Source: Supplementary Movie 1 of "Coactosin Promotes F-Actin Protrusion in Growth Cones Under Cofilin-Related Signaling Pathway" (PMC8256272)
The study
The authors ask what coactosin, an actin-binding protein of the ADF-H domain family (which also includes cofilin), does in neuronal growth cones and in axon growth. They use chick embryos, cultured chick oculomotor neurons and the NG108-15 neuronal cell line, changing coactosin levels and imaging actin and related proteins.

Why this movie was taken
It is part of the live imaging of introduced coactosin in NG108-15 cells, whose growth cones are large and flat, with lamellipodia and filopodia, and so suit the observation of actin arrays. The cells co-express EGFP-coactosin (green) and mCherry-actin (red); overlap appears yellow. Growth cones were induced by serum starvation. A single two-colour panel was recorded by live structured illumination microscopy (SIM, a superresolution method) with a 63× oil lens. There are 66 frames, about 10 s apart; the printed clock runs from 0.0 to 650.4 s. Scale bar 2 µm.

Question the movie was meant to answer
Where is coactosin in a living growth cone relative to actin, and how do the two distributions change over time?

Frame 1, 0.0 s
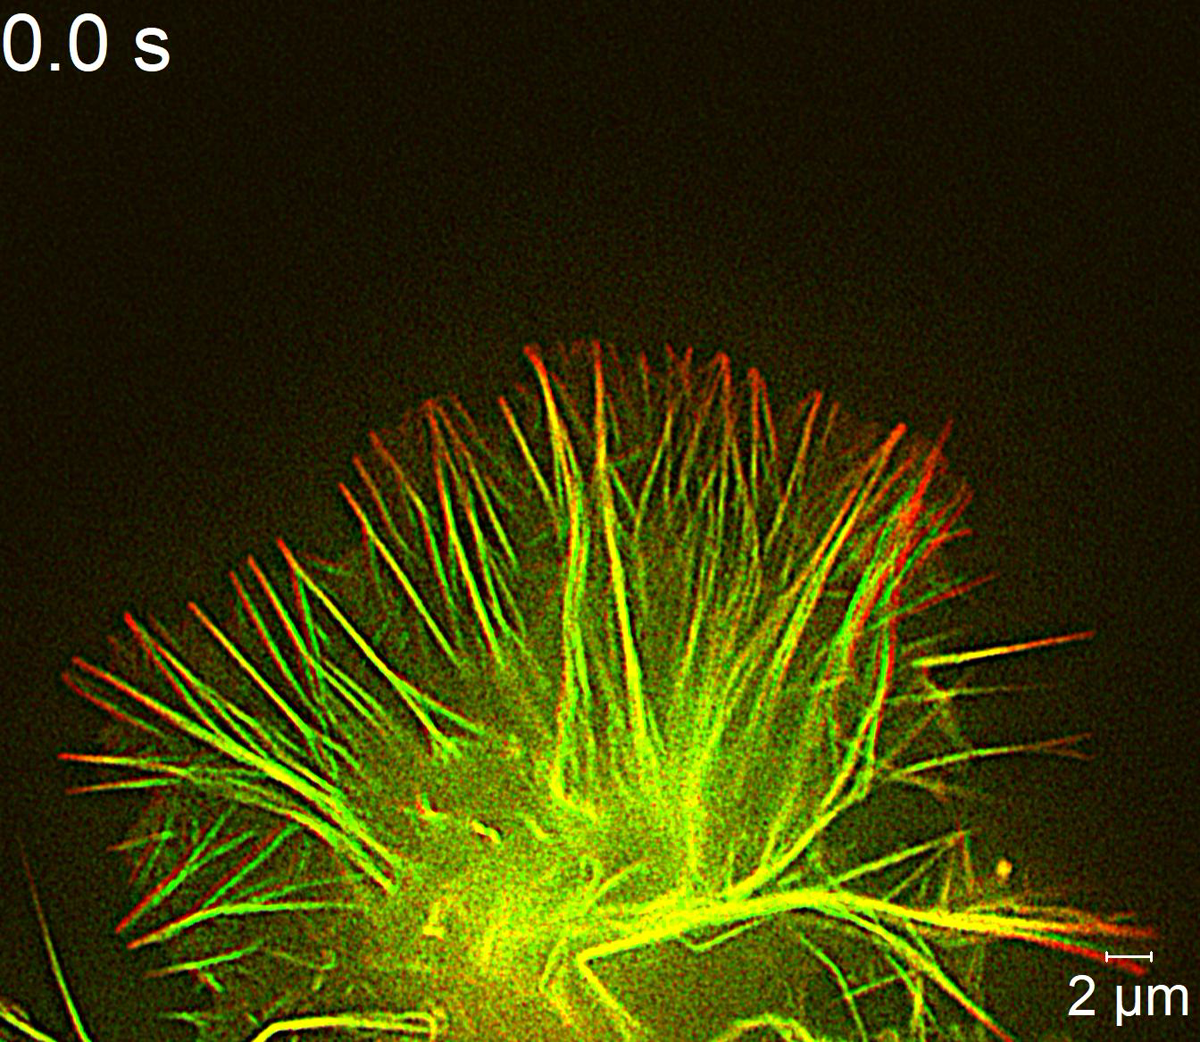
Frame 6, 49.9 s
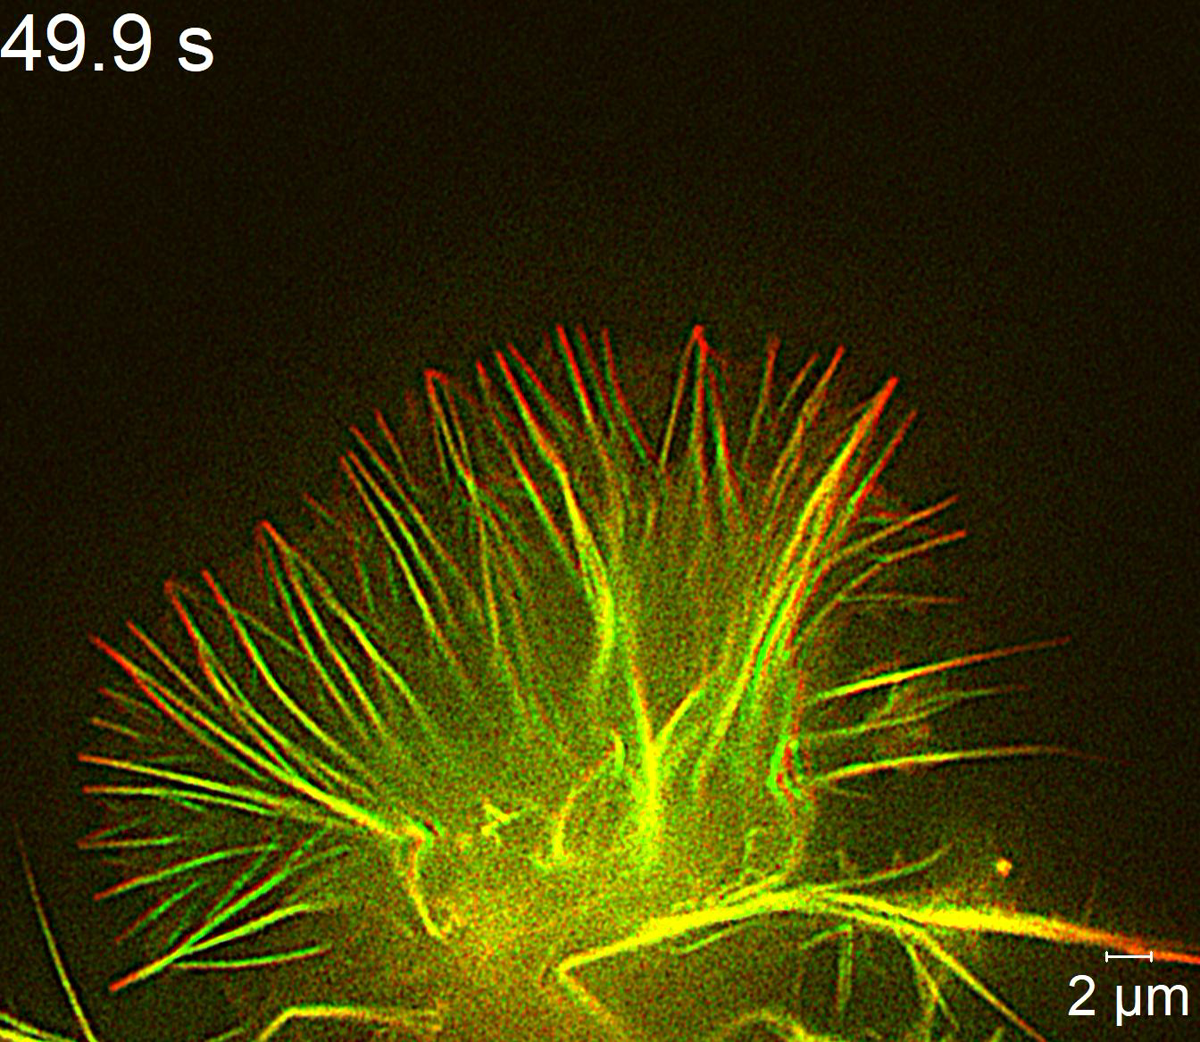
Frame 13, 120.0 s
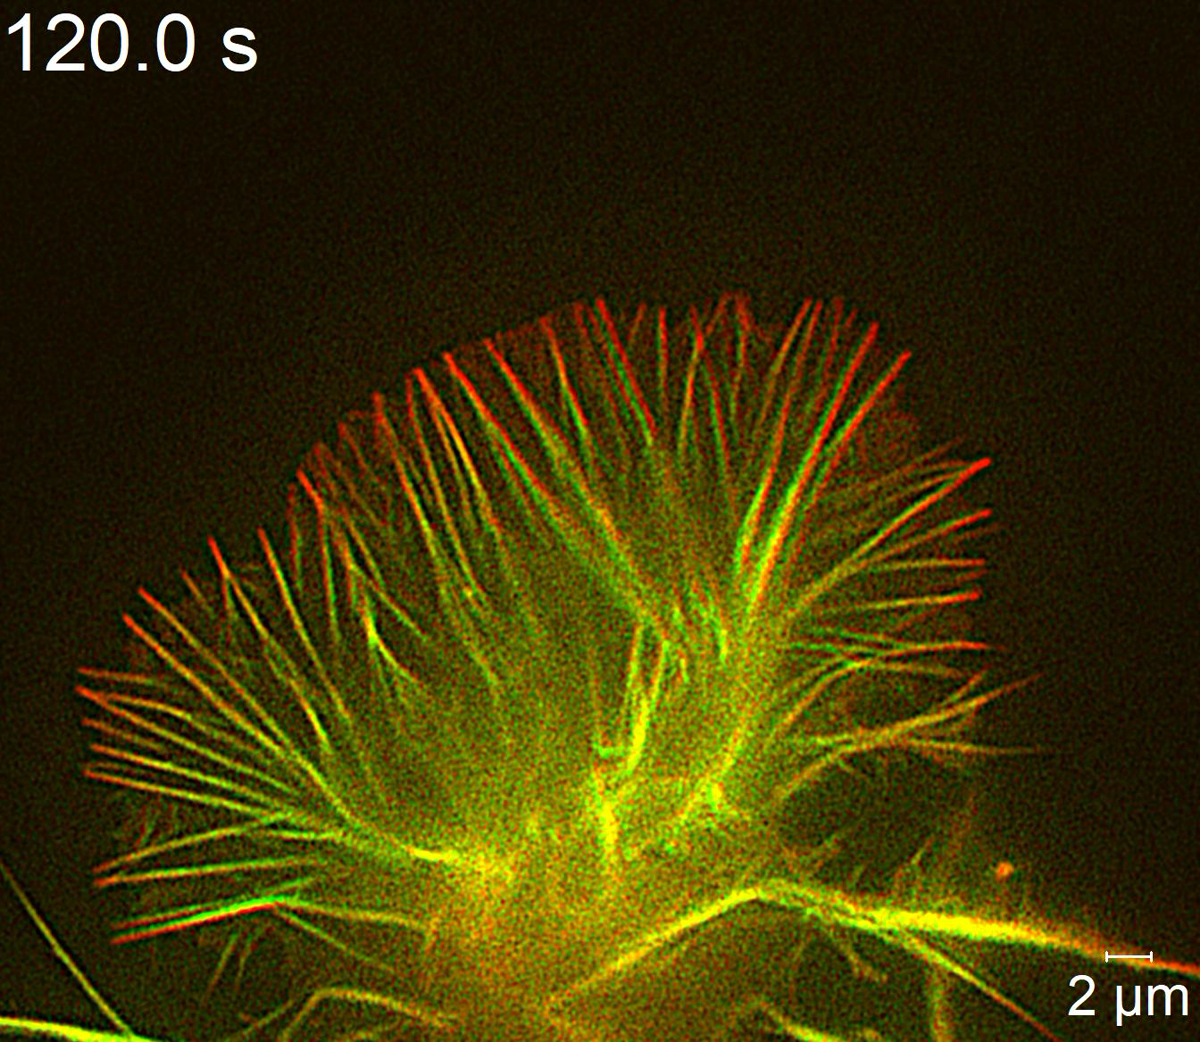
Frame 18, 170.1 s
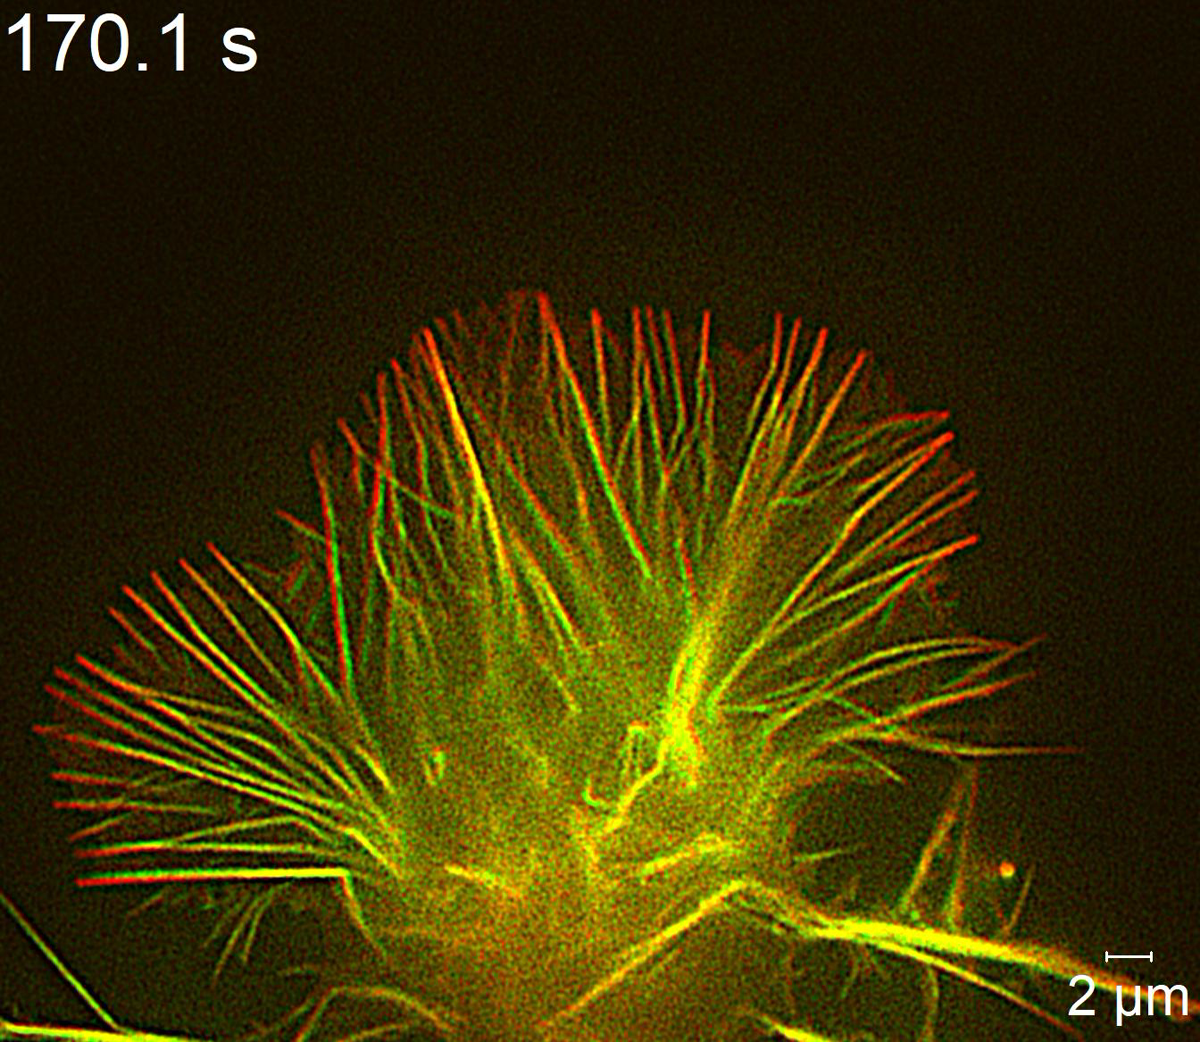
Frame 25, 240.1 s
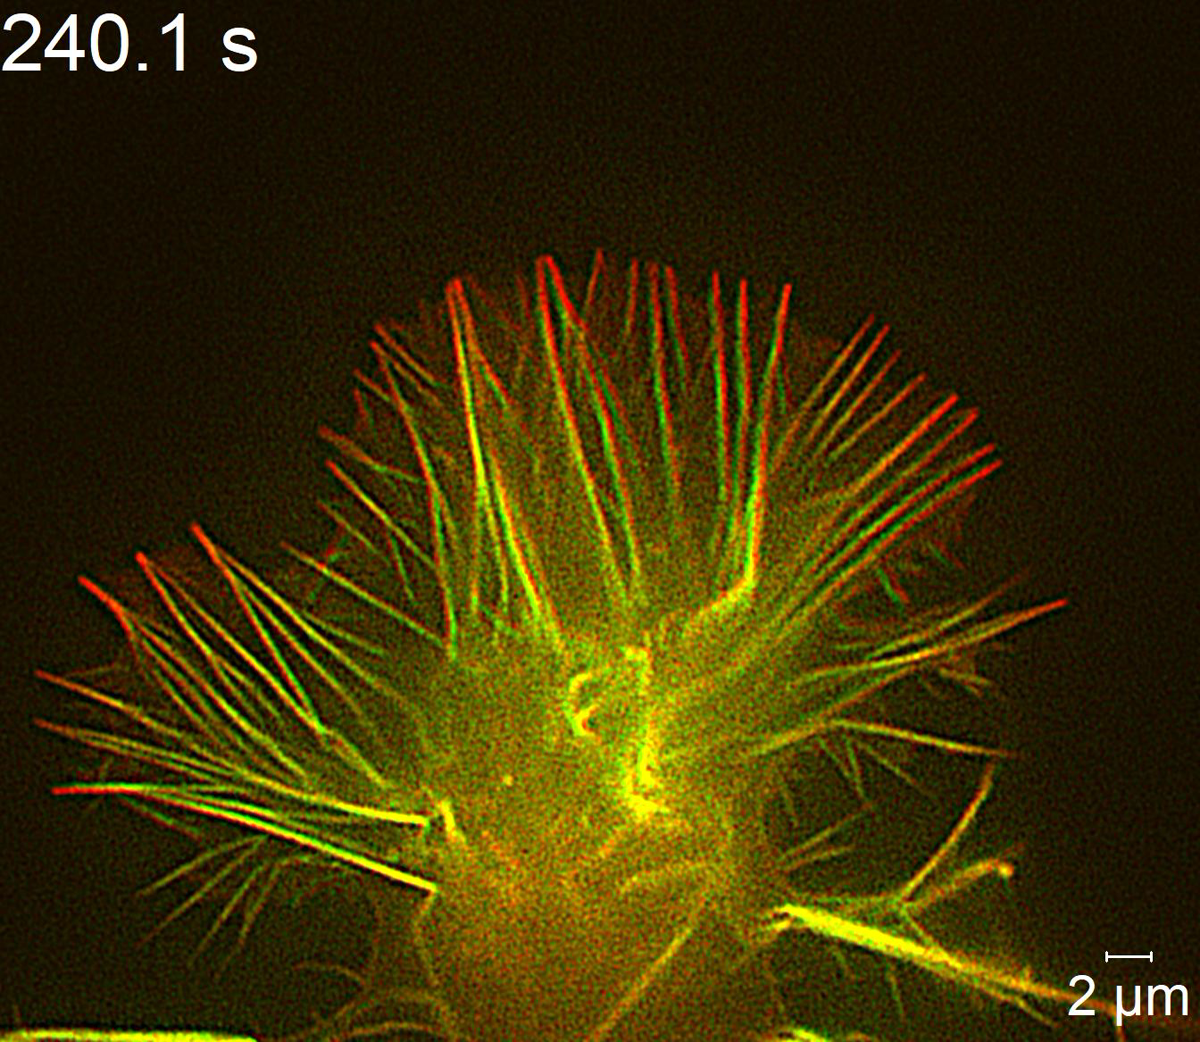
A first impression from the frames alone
A coactosin-poor actin rim keeps nearly constant width while the edge moves and the network flows through it. Seen: mCherry-actin dominates the distal microns of front filopodia and whole young veils. EGFP-coactosin rises to half by about 1.5 µm and levels off by about 3 µm (earlier notes), including during the faster advance after 420 s. Known: tips hold the newest filaments, and flow turns distance into age. Inference: coactosin waits roughly 20–40 s before loading, perhaps for nucleotide turnover, filament crosslinking changes or departure of a tip competitor. A width set purely by age should change with local flow speed, whereas a width set by a membrane-bound tip factor should not. The movie contains regions that could separate these two, and that has not been done.

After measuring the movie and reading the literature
Coactosin lags actin at growth cone tips
In one filmed growth cone, the newest actin at filopodial tips carries little introduced coactosin, which builds up gradually behind the tip, and on average the coactosin-poor stretch is longer in filopodia that have recently grown than in those that have recently withdrawn.

First, what limits this: one cell, overexpressed EGFP-coactosin, unknown display scaling. The other two movies show no coactosin channel (0 of 2 usable). Swapped tags, soluble EGFP and slowed flow could not be tested. The test the reader asked for, rim width against local flow across filopodia, was null in 48 tracks.

A filopodium grows by adding actin at its tip while the bundle slides back, so distance from the tip is roughly filament age. The coactosin-poor rim is real: it appears in 6 of 6 epochs and 6 of 6 sectors among 2176 profiles. Actin is near full strength within 0.2 µm, while coactosin is at a quarter there, half by about 1.1-1.4 µm, and still rising at 4.8 µm. Registration error is mostly below 0.1 µm, and flank subtraction does not remove the rim.

Steady width holds only for the average. Texture matching along 1446 linked pairs gave a flow of about 0.09 µm/s. Filopodia that had advanced had longer rims (1.20 µm) than those that had retracted (0.84 µm); the relation is weak (rho 0.21, 838 profiles), and future speed had none. Following the material, coactosin per actin rose similarly in 10 s in 6 of 6 tip-speed bins near the tip; further back the gain rose somewhat with tip speed, but less than a tip-fixed profile predicts.

The proposed 20-40 s wait is not supported: no lag is resolved, and the rise is slow, with a length of about 4 µm, very roughly 40 s. Gradual loading is my preferred description, at about even odds; the cause is untested.

Against it: no effect of flow across tracks, shorter rims in brighter bundles, the slowest flow with the widest rim in the last epoch, short rims on the left at near-normal flow, and a self-normalised metric with no relation to past speed. A gradient anchored to the cell body could mimic the dynamic tests. Endogenous coactosin appears to reach the tip (Fig 3) and tracks actin in Fig 5J.

The paper holds part of this: Fig 4A-C and 4J show the weak tip, and the legend places coactosin accumulation shortly after ATP-actin incorporation. Its text stresses tip enrichment. The nearest relative elsewhere is cofilin's base-rich gradient in growth-cone filopodia (PMC9068697). What remains new, within a limited search, is a modest kinetic reading from one cell.

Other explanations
1) Gradient anchored to the cell body or thickness rather than to the tip (about 27%). FOR: it also predicts history dependence and constant gain for a fixed inward displacement, and fits the missing flow effect; non-binding K75A also looks weak near the edge in Fig 4D-F (by eye). AGAINST: flank-subtracted bundle green shows the same gap. Not excluded; no test here separates it cleanly from ageing.
2) Tip-bound factor or competitor setting a fixed width (about 15%). FOR: steady epoch average; no width-flow relation in 48 tracks; self-normalised metric null. AGAINST: history and material-frame tests.
3) Optical shift, exposure order or bleaching as the main cause (about 5%). AGAINST: offset mostly under 0.1 µm, all sectors, first epoch, and a fixed phalloidin cell. Exposure order itself is not known.
4) Tag or overexpression effect (could underlie any of these). FOR: endogenous coactosin reaches the tip in Fig 3C inset, and Fig 3G rises earlier than Fig 4J; Fig 5J shows endogenous coactosin rising together with actin in oculomotor neurons. AGAINST: fixed, punctate antibody stain. The claim is limited to EGFP-coactosin in this cell.

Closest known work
Nearest: PMC8256272 (source, opened): same movie; rim visible in Fig 4A-C and J, timing in the legend. Left as new: live profile, flow, absence of a resolved lag, and the weak dependence on past tip speed. PMC9068697 (opened, passages): growth-cone filopodia with fascin distal and cofilin proximal, a graded switch; same kind of tip-poor ADF-H pattern, but cofilin, nearer the base, hippocampal neurons. PMC3890291 (opened, passages): COTL1 with F-actin at the T cell synapse, competing with cofilin; no rim in passages read. PMC2654150 (opened, passages): AIP1 speckles spread in proportion to F-actin in lamellipodia, a contrast. PMC3281045 (abstract only): treadmilling in growth cones. Hou et al. 2013 (coactosin at filopodial tips, neural crest) known only through the source's citation.

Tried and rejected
Self-normalised rim metric: no relation with past speed (rho 0.007, 0.009, -0.003 for 10, 20, 30 s), only -0.10 with next-step speed. Frame-normalised metric with the current tip position: rho 0.10-0.21 with past, but also -0.09 with next-step speed, consistent with tip-location error, hence lagged windows. Green/red ratio half-point: weaker trend, and flat for some windows (and 0.98, 1.11, 1.07 for t-20 to t-10). Per-track flow comparison: null in 48 tracks, narrow flow range. Plain kymographs: flow lines visible, no usable per-filopodium rate. First tracing script gave no output, replaced by ridge following. One registration call failed, redone.

